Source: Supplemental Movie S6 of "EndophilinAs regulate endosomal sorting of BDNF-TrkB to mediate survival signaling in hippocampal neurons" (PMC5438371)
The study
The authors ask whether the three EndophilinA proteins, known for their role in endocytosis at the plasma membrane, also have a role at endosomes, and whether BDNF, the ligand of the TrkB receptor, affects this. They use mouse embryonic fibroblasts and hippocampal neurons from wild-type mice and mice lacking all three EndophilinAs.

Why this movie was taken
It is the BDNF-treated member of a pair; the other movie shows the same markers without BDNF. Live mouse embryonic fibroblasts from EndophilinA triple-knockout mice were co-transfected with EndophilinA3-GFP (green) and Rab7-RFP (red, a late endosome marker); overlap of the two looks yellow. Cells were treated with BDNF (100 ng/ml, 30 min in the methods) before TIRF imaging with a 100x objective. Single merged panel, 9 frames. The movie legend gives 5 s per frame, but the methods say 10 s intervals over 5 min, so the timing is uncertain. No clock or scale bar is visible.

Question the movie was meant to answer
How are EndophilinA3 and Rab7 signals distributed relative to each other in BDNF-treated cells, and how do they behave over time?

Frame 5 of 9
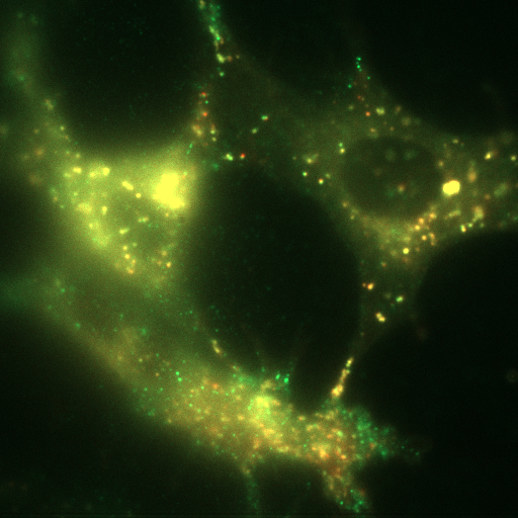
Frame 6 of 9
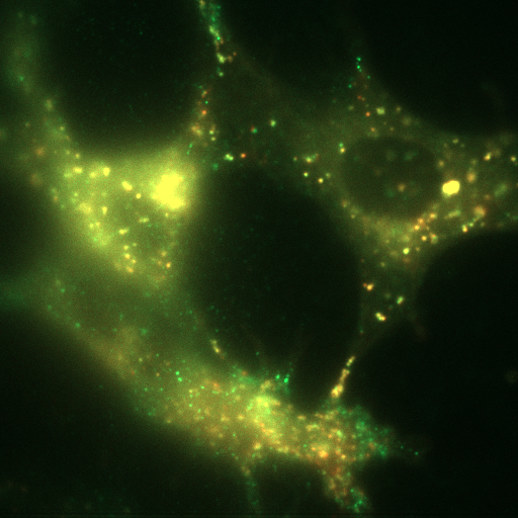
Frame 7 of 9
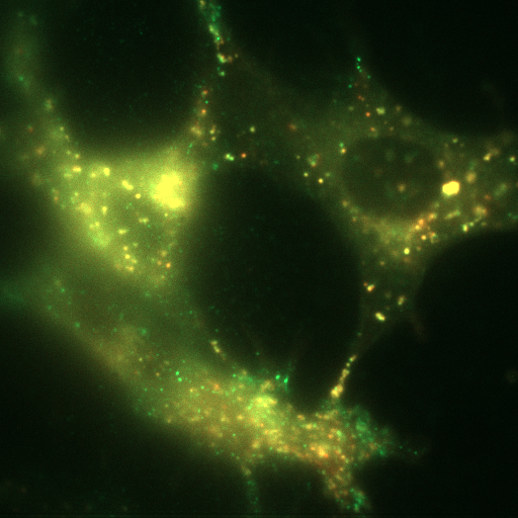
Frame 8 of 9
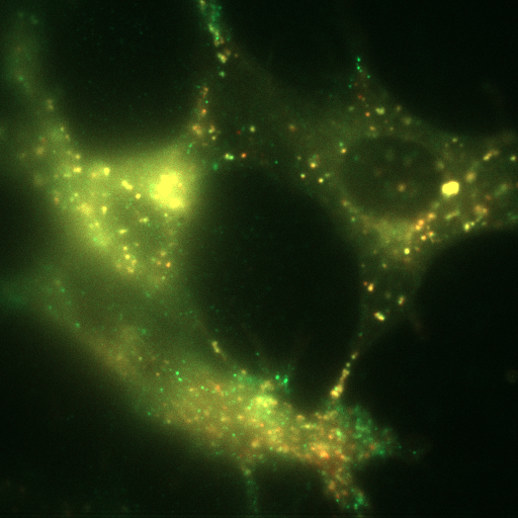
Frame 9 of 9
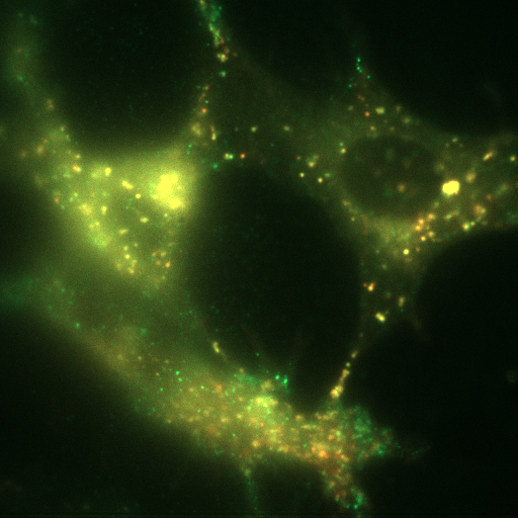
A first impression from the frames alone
Outermost endosome leaves a jammed row while the base stays put. Seen: the row is compact through frame 5, gaps in frame 6, and by frames 8-9 the outer end has become spaced beads extending toward the right-hand cell, while the base and middle stay in place. Established: late endosomes pause and run on microtubules, and narrow processes can crowd cargo. Inference: endosomes may queue in the process and be released one at a time from the free end, which would make it a small traffic jam. Local stretching of the process or bead separation by membrane tension are alternatives.

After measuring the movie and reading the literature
One endosome piece leaves a packed cell tail
In one thin cell tail packed with late endosomes, the endmost body came apart once: one bead stayed and the other piece crept about eight pixels away, which looks like ordinary endosome movement and gives no evidence of a queue being released one by one.

The tests that would decide the cause cannot be run: there is no motor, microtubule or membrane marker, and the movie has nine frames. What follows rests on one departure from one row in one movie.

The departure is real. The endmost body of the row sits at 41-42 px along the tail for five frames, then moves to about 49 px by frame 9 in both the Rab7 and EndophilinA3 channels. Separate tracking gives 8.4 px. A bead at 38.5 px is left behind and does not move in frames 7-9; the base is still to within a pixel. Drift is at most 0.2 px. The gap is faint in frame 6 and clear from frame 7.

Parts of the description were off. A gap already separated this body from the rest in frame 1. The middle group made a small step at frame 4. The row appears to lie in the right-hand cell's tail, so the 'free end' is probably the cell-body side (inferred).

The traffic-jam reading is not supported. It needs a series of departures, and there is one; the next bead did not follow. A slow queue cannot be excluded in nine frames. Nor is the movement special: 9 of 361 tracked spots in this movie moved at least 7 px.

Two arguments failed their controls. The unchanged outline of the tail cannot rule out stretching, because an imposed 8 px shift hardly moved the measured edges. Local stretching is therefore only disfavoured, by the fixed bead and by a faint spot beyond the row that moved about 2 px rather than 8 (identity insecure). The redder leading end resembled the tubules of Fig. 5, but red leads green in moving spots generally, as a delay between channels would produce.

The simplest account is one late endosomal piece starting to move, probably inward, by splitting from or parting from a neighbour. The outer body looked like several blobs from the start, so splitting is not shown. Its extra dimming is unexplained.

No clear repeat was found in nine tails of S2, S5, S7 and S8; S8 has one insecure candidate, and S4 was only viewed. The source paper already reports moving and tubulating EndophilinA3/Rab7 endosomes, though not this event. Fission followed by movement and cargo jams are published with better evidence. This example adds little.

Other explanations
1. Queue with one-at-a-time release (first reader): about 7%. For: packed row, endmost piece leaves. Against: 1 departure, not a series; next bead fixed for the last three frames; the body was already apart from the rest; middle and base do not advance in turn, apart from one 2 px step at frame 4, before the departure. Nine frames cannot exclude a slow queue.
2. Local stretching of the process: about 10%, raised from my first report. The tail-outline test fails its control: an imposed 8 px shift moved the measured edges by at most 2 px, so the unchanged outline says nothing. Remaining evidence against: a faint spot beyond the row at 67.5 px in frame 1 is at 70 px in frame 9, not 8 px further, though it is not found in frames 6-7 and its identity is insecure; spots further up move in different directions.
3. Pearling by membrane tension: about 5%. Against: one gap, one moving piece, no evenly spaced beads along the row.
4. Drift, focus, bleaching, splice: about 3%. Against: drift at most 0.2 px, fixed neighbours, smooth frame differences.

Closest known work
Nearest: PMC5438371 (opened), the source paper: same cells and markers, reports moving and tubulating EndophilinA3/Rab7 endosomes. What is left as new: only this one unrepeated example in a tail.
PMC3091875 (opened passages): tubular endosome fission, then movement, blocked by dynasore. Differs: early/EGF endosomes, HeLa; fission there is tested, here it is not.
PMC10645962 (opened passages): cargo traffic jams at cytoskeletal crossings and tandem movement, unlabelled. Same jam idea, much better evidence; not a tail, no Rab7.
PMC6823667 (opened passages): review of cargo crowding in narrow neuronal processes.
PMC7737607 (opened passages): inward late-endosome transport depends on dynein; no rows.
PMC3483219 (opened passages): lysosomes cluster at tips of protrusions, most after AP-3 or rabip4 loss; no departure described in what I read.
PMC11188082 (opened passages): lysosomal tubules resolve into moving vesicles; damage/LRRK2 setting.
PMC13083050 (Sood 2018, axonal traffic jams): could not be opened.

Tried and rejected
Tail-outline test for stretching: withdrawn, failed its synthetic control. Red-leading tip as a Rab7-rich tubule: withdrawn, red leads green in moving spots generally (271 measurements, 0.22 +/- 0.05 px, 65% positive). Mass balance: prevented by bleaching, TIRF depth and clipping. One body versus several: three blobs fit better but some fits hit bounds, undecided. Sequential release in nine other tails: no clear case, but the kymographs were read by eye. A first tracking script crashed and gave no result. BDNF dependence: not testable from one event.

